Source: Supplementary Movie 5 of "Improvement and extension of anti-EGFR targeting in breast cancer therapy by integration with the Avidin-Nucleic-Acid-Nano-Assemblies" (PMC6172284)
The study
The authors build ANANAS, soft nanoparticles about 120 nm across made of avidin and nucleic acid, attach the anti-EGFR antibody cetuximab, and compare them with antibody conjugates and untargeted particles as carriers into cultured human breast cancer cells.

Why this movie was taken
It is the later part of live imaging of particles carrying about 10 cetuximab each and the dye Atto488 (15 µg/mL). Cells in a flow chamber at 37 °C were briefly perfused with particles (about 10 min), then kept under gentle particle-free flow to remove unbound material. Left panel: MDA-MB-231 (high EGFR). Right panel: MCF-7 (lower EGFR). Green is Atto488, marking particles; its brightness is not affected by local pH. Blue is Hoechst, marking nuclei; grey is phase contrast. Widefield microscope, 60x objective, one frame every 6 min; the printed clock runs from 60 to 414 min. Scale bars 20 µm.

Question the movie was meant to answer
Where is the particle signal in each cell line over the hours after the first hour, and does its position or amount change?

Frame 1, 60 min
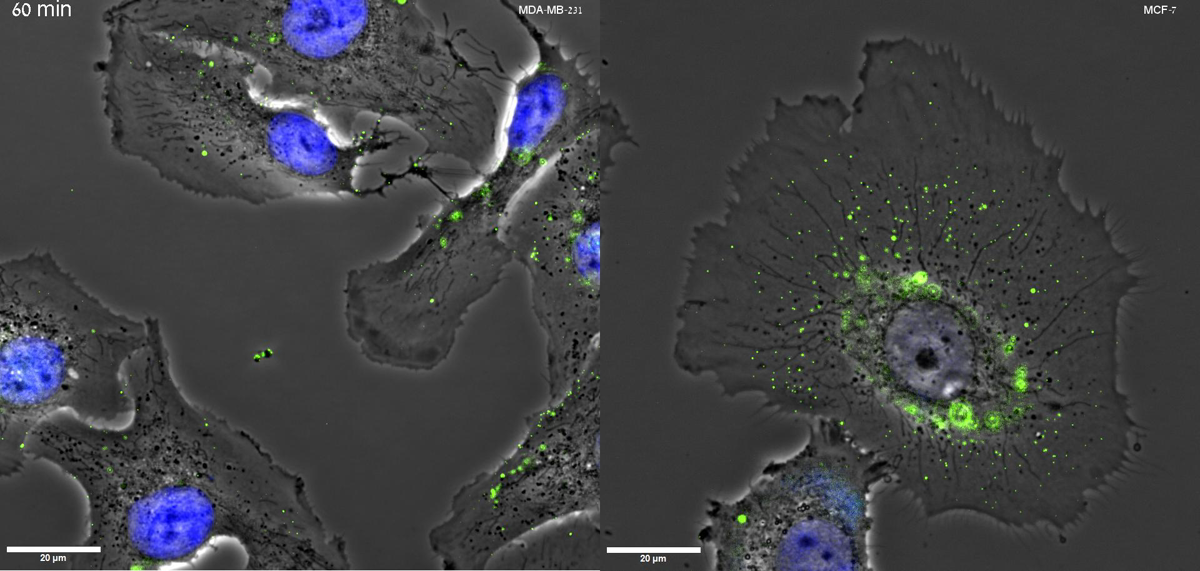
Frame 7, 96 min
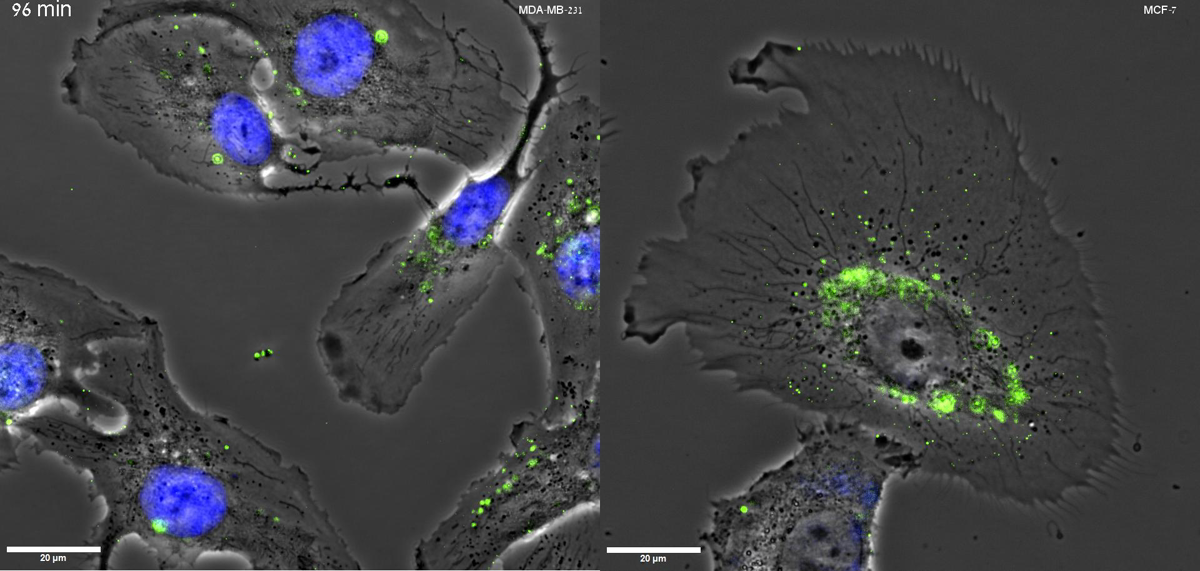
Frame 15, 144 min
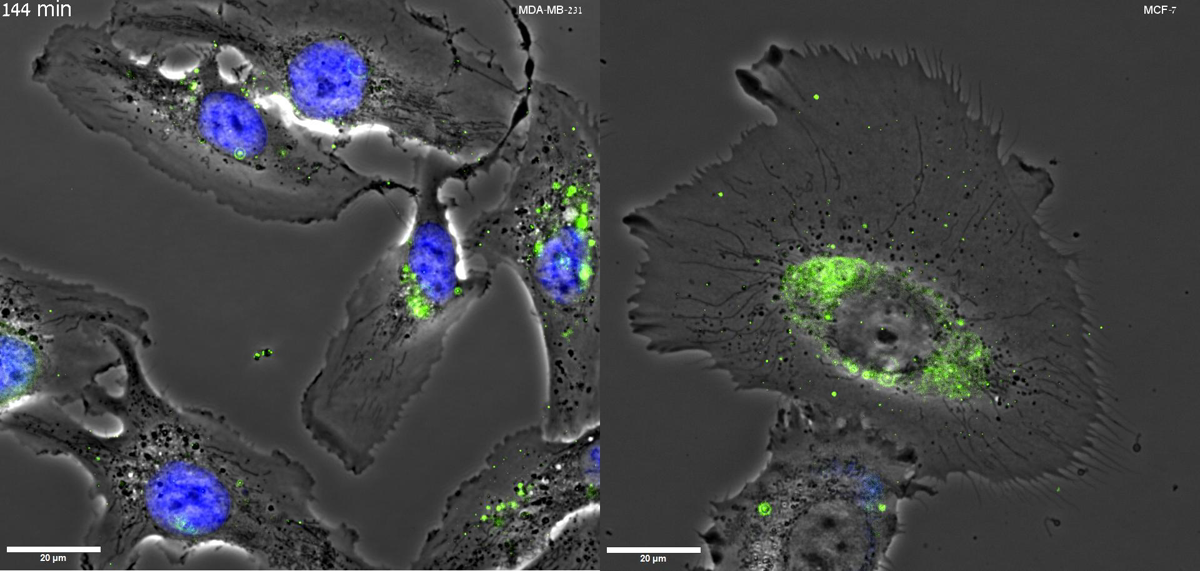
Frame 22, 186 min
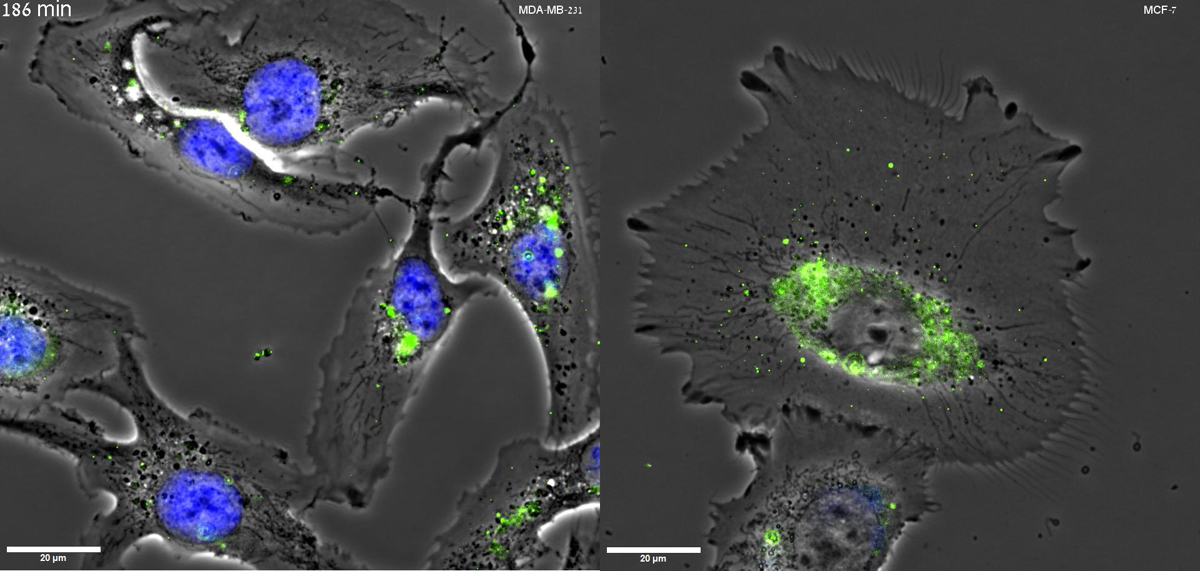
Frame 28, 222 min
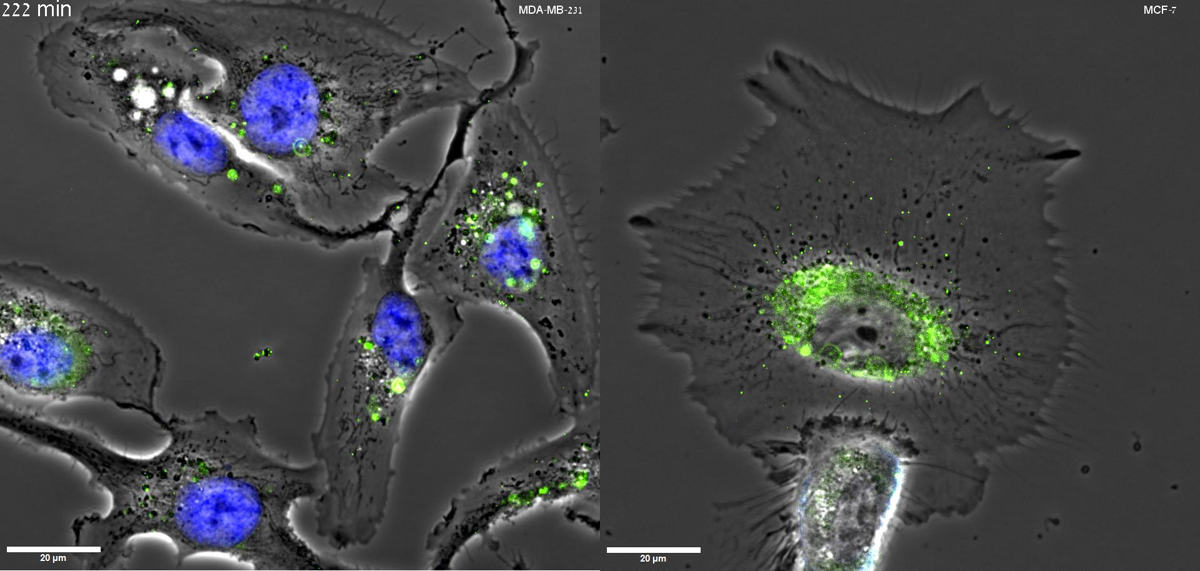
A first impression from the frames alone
Particle signal in the large MCF-7 cell keeps rising for hours after the single load was washed out. Seen: the perinuclear signal becomes larger and brighter. The notes estimate that displayed total signal roughly doubles, and most of the gain comes after 144 min, when few peripheral puncta remain to feed it. Individual peripheral puncta do not brighten, which argues against a general gain change. Established: Atto488 is pH-insensitive, so acidification should neither dim nor brighten it, and crowded dyes can self-quench. Inference: lysosomal breakdown of the avidin/nucleic acid core may separate the dyes and unquench them, so the rise could report particle disassembly. Alternatives are concentration of cargo that was too dim to see, a thicker cell centre, autofluorescence, or display clipping.

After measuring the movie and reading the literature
Particle glow near nucleus rises; cause unresolved
After a brief dose of glowing drug carriers was rinsed away, the displayed glow around the nucleus of one breast cancer cell kept growing for five hours, but the movie cannot tell whether each carrier got brighter or whether spread-out carriers simply gathered until they passed a brightness cut-off.

What is seen: in one of two MCF-7 cells, displayed particle signal climbs almost linearly after washout, from 0.74 M units at 144 min to 1.36 M at 414 min (x1.78; R2 0.989). The sparsely loaded neighbour does not show it. Background, clipping and single puncta do not suggest a gain change. In the MDA panel three of four regions rise, but cells enter and leave.

What is untested: the cause. Deciding it needs raw light summed through depth, in vitro digestion, lifetime imaging and unloaded cells; none is available here. Two partial tests could be run.

First, a display floor. The movies were background-subtracted, and empty areas in this one are exactly zero. In the antibody movie total signal is nearly conserved, x1.12, but an imposed floor of 40 units turns that into x1.72, because label gathers into bright vesicles; both antibody cells do this. Gathering plus a floor can therefore imitate the effect. Whether the true floor is high enough is unknown, and the hidden pool it requires, some 5-6 units per lamella pixel, is inference.

Second, thickening. The cell shrinks and its centre brightens in the grey-carrying channel, but its area is stable from frame 33 while green rises another x1.30, and detrended signals are unrelated. This went against the thickening part of my reading.

Dequenching stays possible. The dyes have 40% of free brilliance with 230 per particle, allowing x2.5; the rise is late, and first-hour totals are flat or falling. Against it, the gain from the start is x3.5, single puncta do not brighten, and the paper's own MCF-7 flow cytometry rises only modestly from 3 to 6 h even under continued incubation (Figs 2a and 3b). Continued inward flow of small puncta is numerically possible too.

I put gathering above a floor at about 45% and dequenching at about 25%. The paper states that no signal was lost over 6 h and infers stable entrapment, citing a figure that shows antibody flow cytometry; I found no rise reported. Brightening of a crowded anti-EGFR conjugate inside breast cancer cells is already known (PMC3446396), so a positive answer would be a new case of a known effect. Its use would be cautionary: if unquenching occurs, it could mask loss, and constant light would not prove intact particles.

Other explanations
1) Dequenching on particle breakdown (first reader), about 25%. FOR: 230 Atto488 per particle at 40% of free-dye brilliance, antibody 1.4 dyes at 61%, so up to x2.5 is possible; late rise of x1.78 fits; no rise in first-hour low-floor totals; antibody rises little; the steady rise is independent of shape fluctuations. AGAINST: x3.5 from the start exceeds x2.5. Population flow cytometry of MCF-7, which has no display floor, rises little from 3 to 6 h even with particles incubated throughout (Fig. 2a, about 0.55 to 0.63; Fig. 3b, about 1.3 to 1.75; read by eye), against about x1.45 in this cell from 180 to 360 min (0.86 to about 1.25 M). It mixes early and late cohorts, so it weakens but does not exclude. Single puncta do not brighten. 40% brilliance need not be self-quenching. The antibody control is weak, being partly diffuse or at the surface.
2) Continued uptake or inward flow, about 15%. About 23 lamella puncta per frame (20k units) could supply the needed 14k per 6 min; 5% stay within 3 px, but movement alone could do that. Against: 0.07 extracellular puncta per frame.
3) Thickness or autofluorescence alone, about 10%. The rounding neighbour goes diffusely green but mean is only 1-6 units; see null correlations.
4) Gain drift or clipping, about 5%.

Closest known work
Nearest, opened: PMC3446396. Anti-EGFR panitumumab with self-quenched Alexa680 (5.2-fold dequenching in SDS) in MDA-MB-468 breast cancer cells: intracellular dots at 8 h brighter than with the one-dye conjugate. Same: EGFR targeting, crowded dye, brightening after internalisation, low-dye control. Differs: antibody not avidin particle, continuous incubation, endpoint, other dye. Left as new if dequenching were proven: only that avidin-nucleic-acid particles do it, followed over time after washout.
PMC4273092 (opened): over-labelled butyrylcholinesterase brightens on proteolysis; degradation probe in mice.
PMC4883360 (abstract only): BODIPY-crowded albumin brightens 3.5-fold with proteinase K.
PMC10456865 (abstract only): DQ-BSA bead proteolysis assay.
PMC6172284: source, opened.
My searches returned no report of ANANAS brightening in cells.

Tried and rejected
First static-speck box was misplaced and returned zeros; corrected in a check. Collar mask jumps before frame 13 as fragments merge, so collar comparisons start there. Puncta persistence uninformative at 6-min sampling. Thickening as main driver: tested and not supported; ring-grey differences correlate negatively with green (rho -0.35, p 0.017, uncorrected), also against it. Two antibody cells merge in frame 30, so per-cell ratios use frames 1 and 60. Duplicate-frame check found none. Movie 2 shows a different field, so this cell's first hour is unavailable.

